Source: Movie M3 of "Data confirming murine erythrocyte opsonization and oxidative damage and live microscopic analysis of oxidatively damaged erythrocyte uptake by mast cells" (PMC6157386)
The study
The authors treat mouse (C57BL/6) erythrocytes with the oxidant tert-butyl hydroperoxide (t-BHP, 3 mM, 60 min, 37 °C), check the damage, and examine how RBL-2H3 mast cells respond to normal or damaged erythrocytes.

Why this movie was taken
It is one of three live recordings; the others pair resting mast cells with damaged erythrocytes and activated mast cells with normal ones. Here RBL-2H3 cells, grown on glass and sensitized with IgE, are activated by FcεRI crosslinking while oxidatively damaged erythrocytes are added (1 mast cell to 250 erythrocytes). Erythrocytes are labelled with CFSE (green); the mast cells are unlabelled and seen in the grey image. One merged view, spinning-disk confocal microscope, 100×, 37 °C. Images stated as every 5 s for up to 60 min; the file's frame count does not clearly match this, and no clock or scale bar is visible in the frames shown.

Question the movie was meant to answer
What, if anything, happens between activated mast cells and oxidatively damaged erythrocytes over time, and does either cell type change in shape or position?

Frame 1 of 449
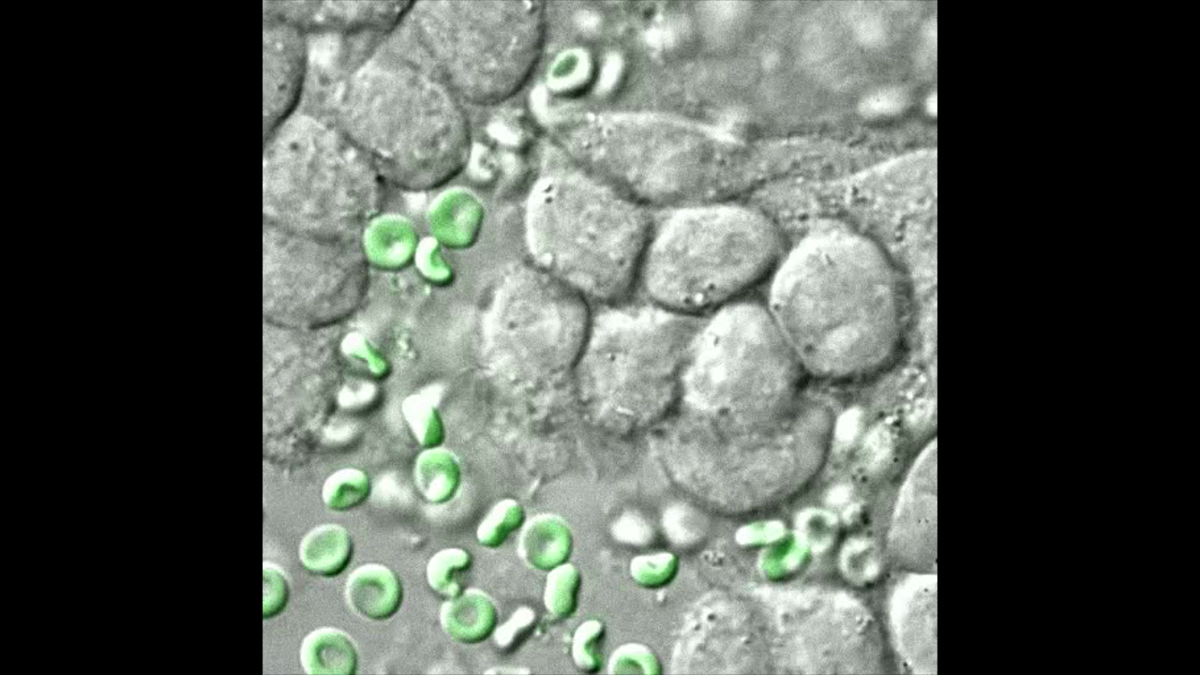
Two cell types share this glass surface: RBL-2H3 mast cells carrying IgE on FcεRI, and small erythrocytes damaged by t-BHP. In mast cells generally, receptor crosslinking drives Lyn and Syk signalling, calcium entry, granule release and actin-based ruffling and spreading. An erythrocyte has no nucleus or motility of its own; its disc shape depends on a spectrin-actin skeleton under the membrane. Peroxide typically oxidizes haemoglobin and membrane lipids, stiffens that skeleton and can expose phosphatidylserine, a signal phagocytes recognize. The experiment asks whether activated mast cells engage such cells.

At the start, most mast cells form tight groups of rounded or polygonal bodies, while others are flattened against the glass. Their granular texture alone cannot show whether degranulation has begun. Many erythrocytes still look like dimpled discs and retain CFSE, which binds their internal proteins, so they have not grossly lysed. Others are folded, angular or dumbbell-like, though some of these may be discs seen edge-on. Small CFSE-positive specks beside the mast cells are probably shed vesicles or fragments. Several erythrocytes lie against mast cell margins, but none is clearly inside one; contact could simply reflect settling. Pale, blurred erythrocytes probably sit outside the confocal plane rather than lacking dye.

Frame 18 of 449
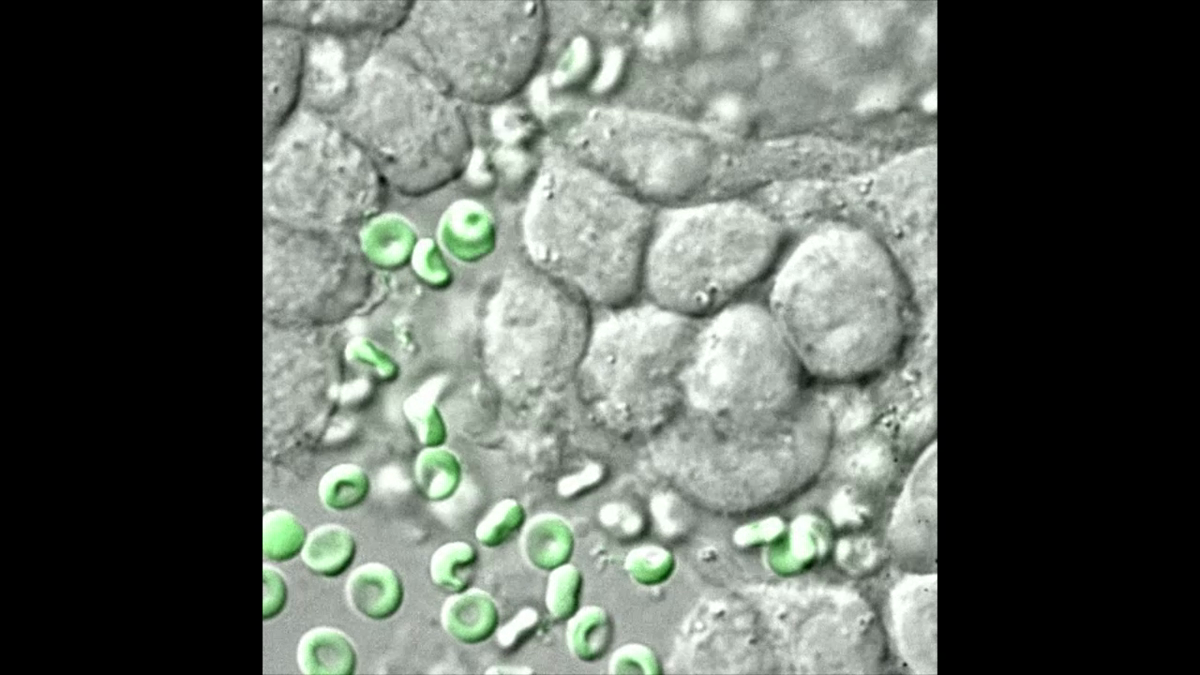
The mast cells are probably remodelling their actin-rich margins while their bodies stay in place. Thin, irregular membrane folds become clearer beside the left-hand group, and the lower edge of the central cluster also reshapes, fitting the ruffling expected after FcεRI crosslinking. A slight focus change could add to this, and nothing here shows granule release.

The erythrocytes move passively. A folded-looking one near the lower edge turns to show a dimpled face, supporting the idea that some odd shapes were discs seen edge-on. A dumbbell-shaped one settles beside the central cluster, and another slides over its neighbour in the lower clump. The angular erythrocyte near the left group becomes cup-like with a central knob; tilting or real membrane deformation could explain this. Another, below the cluster, now has a faint CFSE-positive thread at its side, perhaps a membrane tether or attached fragments. The labelled erythrocytes keep their dye, and none has been visibly engulfed.

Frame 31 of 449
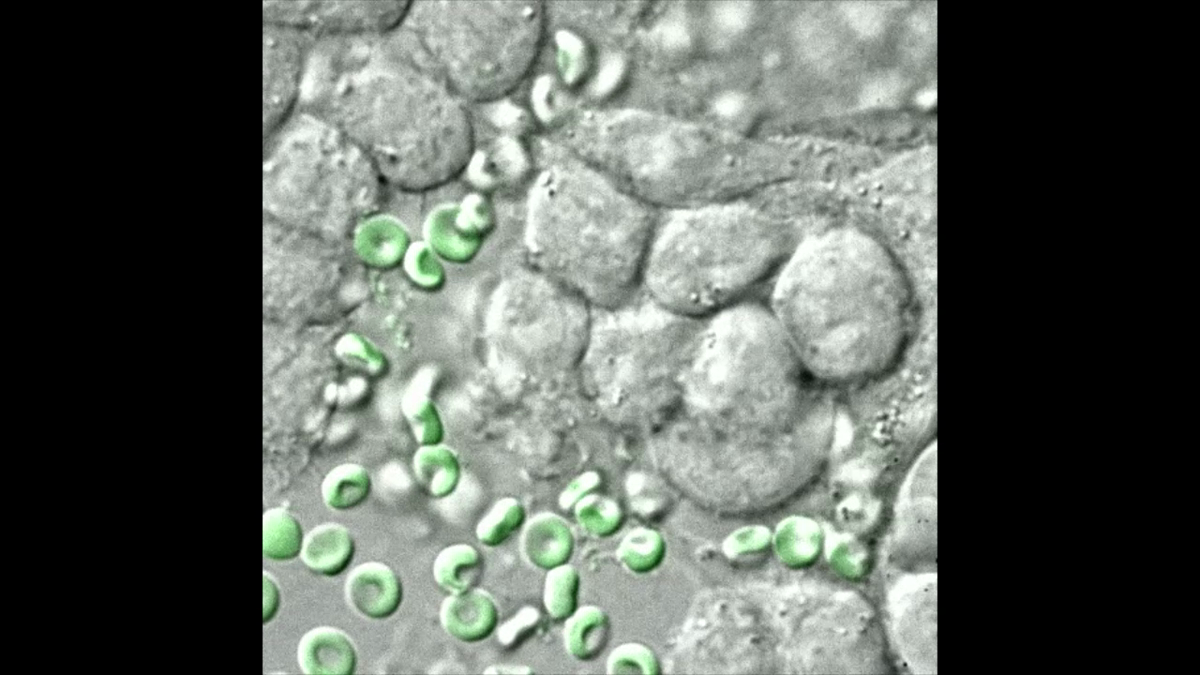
The erythrocytes are still settling and turning among largely stationary mast cells. Two pale ones below the central cluster gain clear CFSE signal as they come into the confocal plane, and so does another at the right of the lower clump. This supports the earlier reading that pale erythrocytes were above the plane, not drained of dye. That clump loosens into a row of three, so its overlapping members were not firmly stuck together.

The cup's "knob" slides from its centre to its edge and now juts out, so it was more likely a small erythrocyte or fragment lying on top than a deformation, though a turning bulge remains possible. Beside the large lower mast cell, a pale body, probably an erythrocyte, narrows along the cell margin; it may be turning edge-on or being squeezed in the crevice.

Mast cells keep gently reshaping their thin margins, especially at the cluster's lower left. The CFSE-positive specks near the left group persist as a loose trail, and no engulfment is visible.

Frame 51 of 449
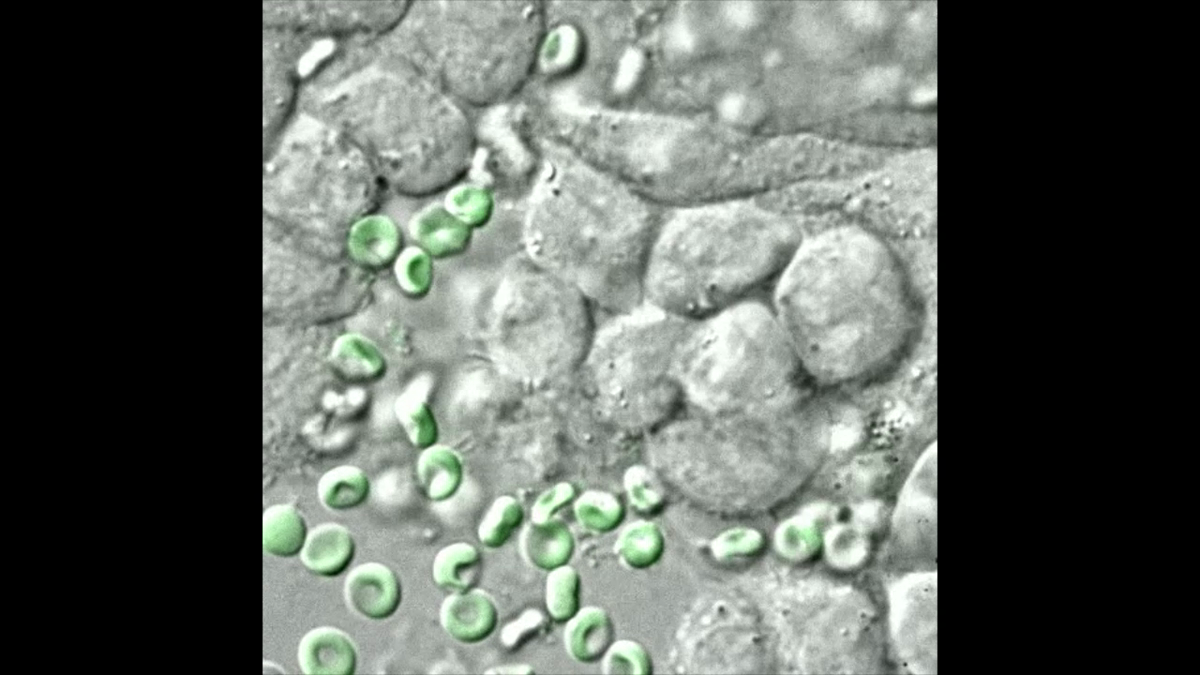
The erythrocytes keep settling and reorienting around anchored mast cells. The "knob" on the cup beside the left group is now clearly a separate erythrocyte: it slides off, gains CFSE signal as it drops into the confocal plane, and opens into a small dimpled disc, ruling out the bulge considered earlier. The cell it rested on then looks narrower and more angular, through tilting or neighbours pressing on a stiffened membrane.

In the lower row of three, the labelled end cell gives way to a pale ring. It probably tilted away as another erythrocyte moved in; dye loss through lysis is possible but unproven.

The mast cells in the central cluster shift their boundaries, and a rounded bulge sharpens between two of them, consistent with cortical actin remodelling. The upper CFSE-positive specks fade while a lower patch persists; dispersal, focus change or uptake could explain this. No whole erythrocyte is visibly engulfed.

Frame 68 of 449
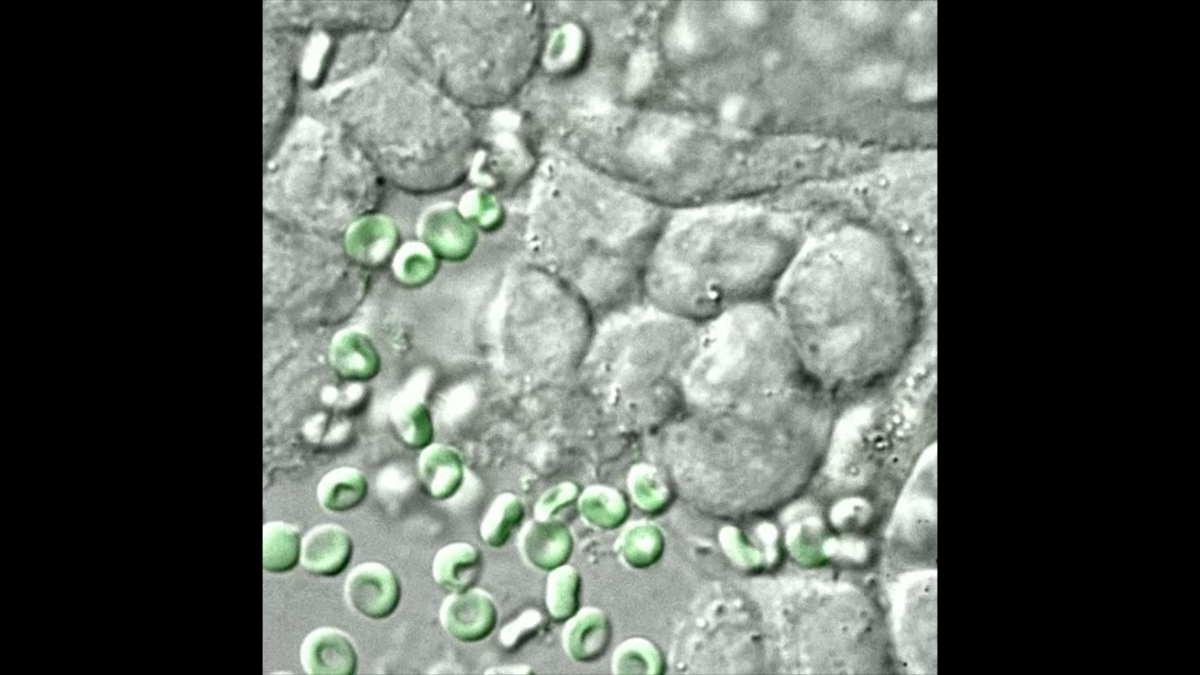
The second of two erythrocytes at the cluster's lower margin now appears tethered to the mast cells. A thin CFSE-positive thread forms between its top and the CFSE-positive patch on the cluster, clearest early in the interval and still present at its end. It could be drawn-out erythrocyte membrane or a string of vesicles; t-BHP-treated human erythrocytes are known to shed vesicles (PMC7650597).

The cluster's lower cell gains a sharper, rounder flank as a bright body grows against its granular neighbour. A mast cell ruffle would fit, but a pale, probably erythrocyte-derived body already lay in this crevice, so blurred erythrocyte is as likely. The leftmost cluster cell becomes narrower, with a crisp edge, through cortical actin remodelling or focus. None of this shows degranulation.

Elsewhere the erythrocytes look passive and intact. In the lower right row, the pale ring soon regains CFSE, so the lysis considered earlier is unlikely; the row then rearranges abruptly, leaving pale, edge-on cells between labelled ones. Beside the left group, the angular erythrocyte rounds into a dimpled disc and its small neighbour turns face-on, so the angular outline was mostly tilt or reversible bending.

Even erythrocytes lying still on glass now hold only about two thirds of their starting CFSE brightness. They fade together, through bleaching or slow dye loss rather than tilt. No engulfment is visible.

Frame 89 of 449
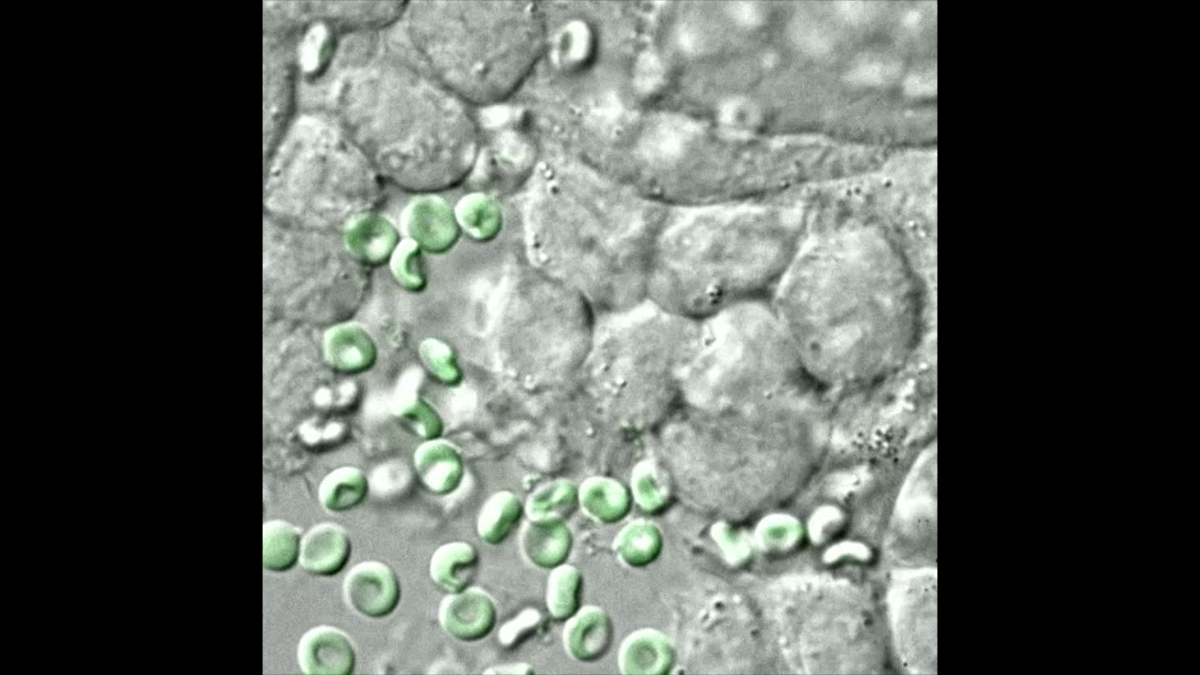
The activated mast cells keep flexing their surfaces without moving their bodies, and much of that flexing is reversible. The bright body on the lower cluster cell's right flank shrinks and breaks into low, patchy brightness against the granular neighbour. A ruffle pulled back by cortical actomyosin would fit, but so would a blurred erythrocyte sinking or turning in the crevice; the grey image cannot separate them. The leftmost cluster cell's crisp edge also blurs again, weakening my earlier reading of sustained contraction there.

The erythrocytes still turn and drift. In the lower right row they spread apart: one opens into a CFSE-bright ring while a pale neighbour becomes a crescent. The small cell beside the left group also goes from ring to crescent, suggesting cup-like discs seen from the side. Late on, another settles into the plane nearby and gains CFSE signal.

At the cluster's lower margin, the CFSE-positive patch becomes clearer and the thread still joins it to the erythrocyte below. That erythrocyte's top begins to taper toward the thread, as a tethered, deformable cell would. The patch is probably erythrocyte material stuck to a mast cell; uptake is unproven, and no whole erythrocyte is visibly engulfed.

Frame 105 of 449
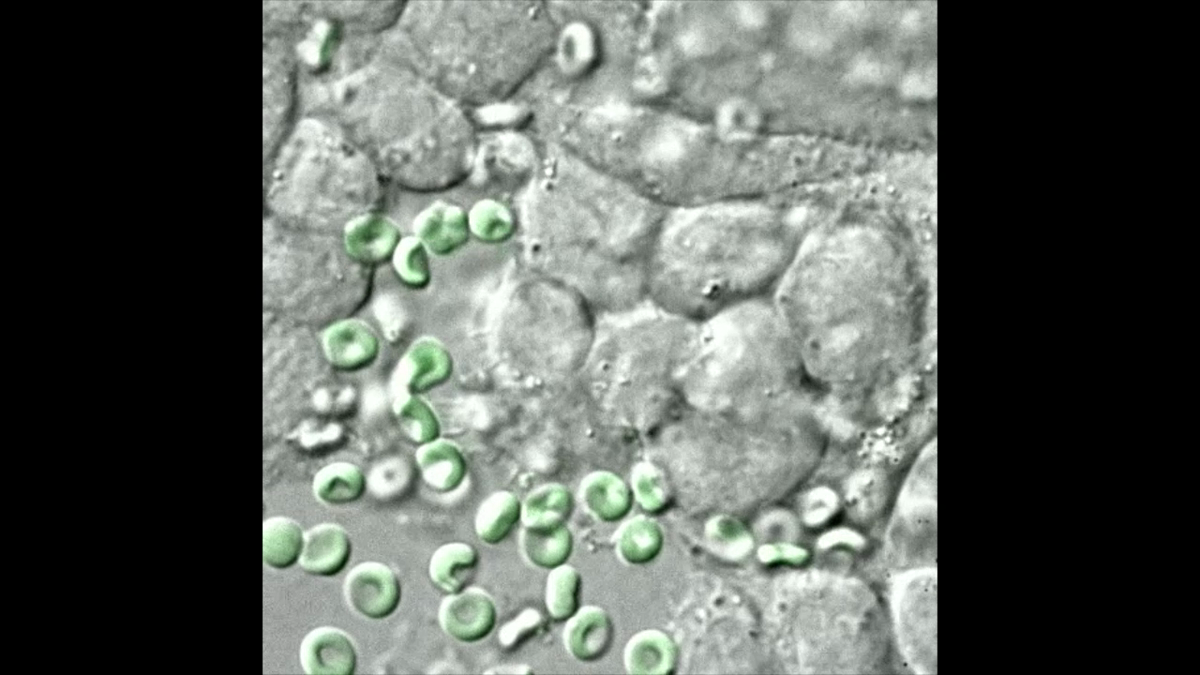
The tethered erythrocyte at the cluster's lower margin keeps a tapered top pointing at the mast cells, while its CFSE-positive thread thins and the patch above fades. A pull on deformable membrane would fit; focus change could explain part of the fading.

In the lower right row, a ring-shaped erythrocyte loses CFSE signal, then a pale ring lies behind a flattened, labelled cell, which finally turns edge-on. Overlap and movement through the confocal plane explain this better than lysis. Next to them, a pale crescent opens into a ring as it moves up toward the mast cells, supporting the tilted-disc reading.

Beside the left group, the folded erythrocyte broadens into a CFSE-bright cup within the first half of the interval. Late and abruptly, over only a few frames, the large disc in the row above it becomes notched and lobed. It stays in place and keeps its dye, so this is one cell bending or tilting rather than a replacement; its oxidized skeleton may contribute.

The leftmost cluster mast cell again shows a crisp, round margin, with fine projections beside it, consistent with continued reversible cortical remodelling. The particles right of the cluster turn from dark to bright, so focus probably contributes, and they are not evidence of degranulation. No engulfment is visible.

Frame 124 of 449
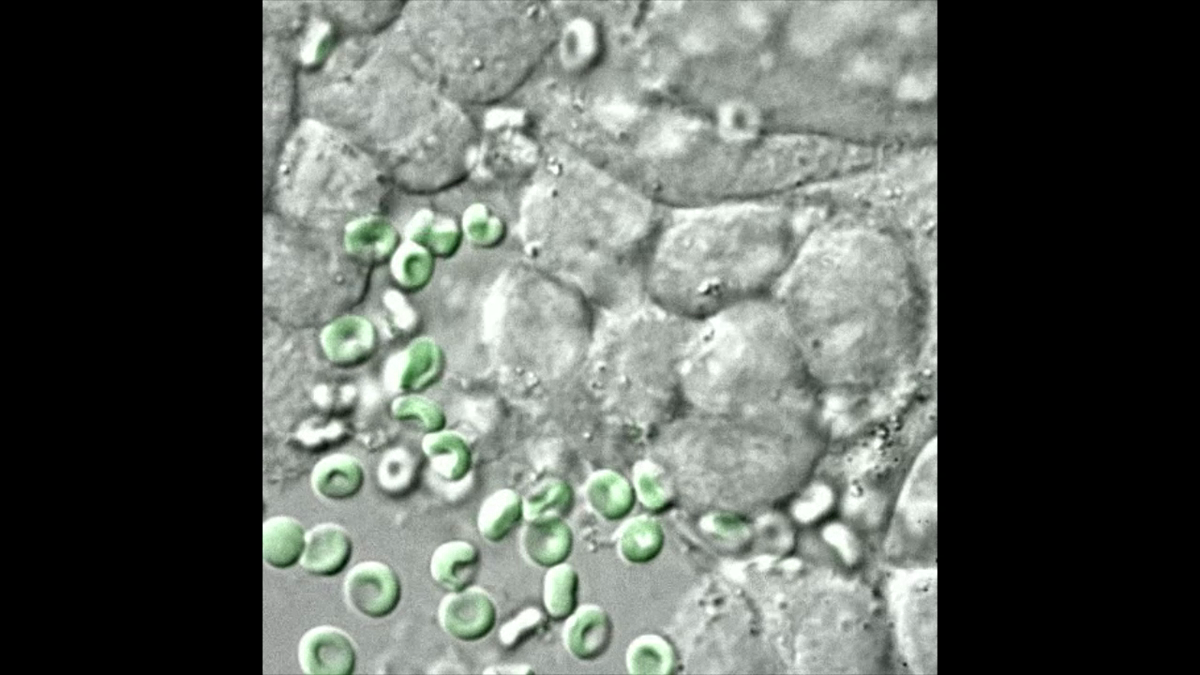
An erythrocyte comes to rest against the lower mast cell's upper margin. The flattened, edge-on cell drifts away from the pale ring to that margin, steadily losing CFSE signal but keeping a rod or dumbbell outline, so it is probably leaving the confocal plane rather than lysing. A second bright, blurred body gathers at its left end and partly merges with it in the last third of the interval. That body may be a mast cell ruffle or another erythrocyte above the plane; engulfment is not shown.

The neighbouring erythrocytes still turn: a ring becomes dumbbell-like and a crescent swings obliquely. Beside the left group, the small crescent reopens into a ring, again fitting a tilted cup. The lobed erythrocyte above it narrows at the waist, folds, then looks like a pale lobe beside a labelled one. Its outline changes without a break, so it is one cell bending or tumbling, not two overlapping ones.

The leftmost cluster mast cell broadens and becomes angular. The CFSE-positive patch at the cluster's lower margin reappears, so its earlier fading was probably a focus change rather than loss.

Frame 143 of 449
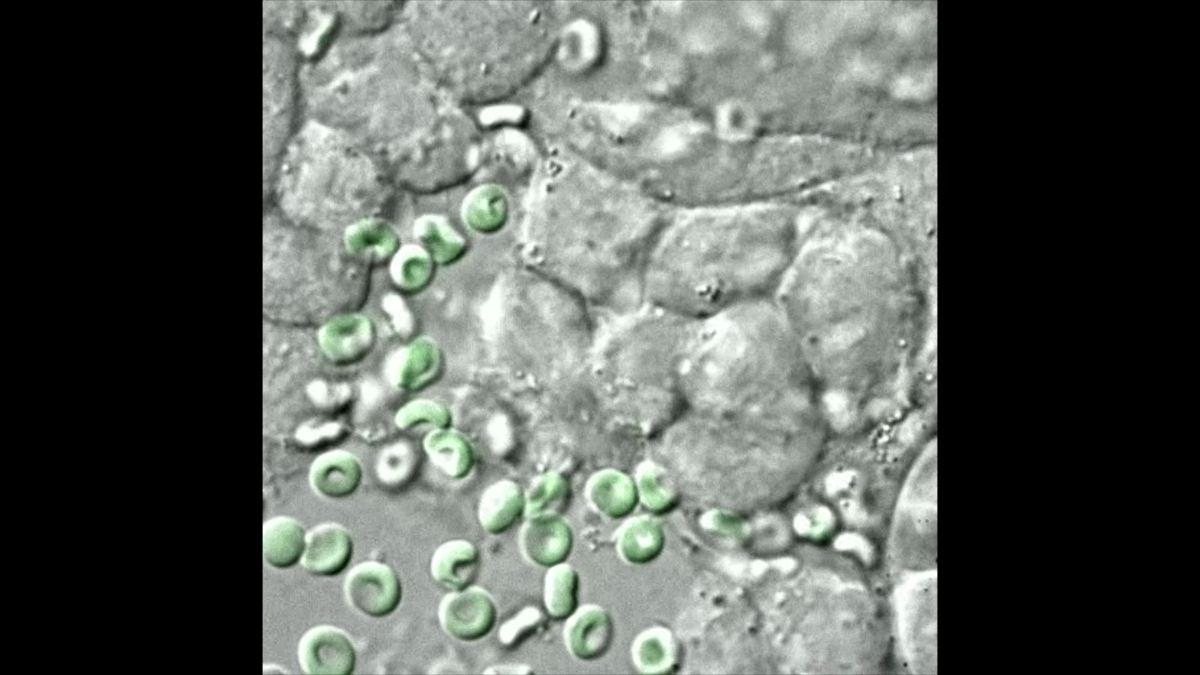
The damaged erythrocytes stay mobile in the gap between the central cluster and the lower mast cell, which argues against firm capture there. The dumbbell-like cell opens early into a dimpled face, then drifts away from the cluster margin and, near the end, regains patchy CFSE signal as part of it enters the confocal plane. Its oblique neighbour swings round into an arched crescent, as a tilted cup would.

The erythrocyte that reached the lower mast cell's upper margin does not move on. It keeps its dumbbell outline there without CFSE signal, and the bright haze at its left end persists, so the beaded row I took for mast cell folds is at least partly erythrocyte. A whole, bright outline without dye signal fits a cell lifted out of the confocal plane better than a lysed one.

Beside the left group, the pale and labelled lobes quickly become one folded outline, favouring a bent or tilted cell. Its neighbour turns face-on. Below the leftmost cluster cell, a blurred body sharpens into a pale oval, probably a settling erythrocyte.

Mast cells continue to reshape in place: the left group's squarish cell rounds up, with a rougher surface, probably through cortical actin remodelling. No engulfment is visible.

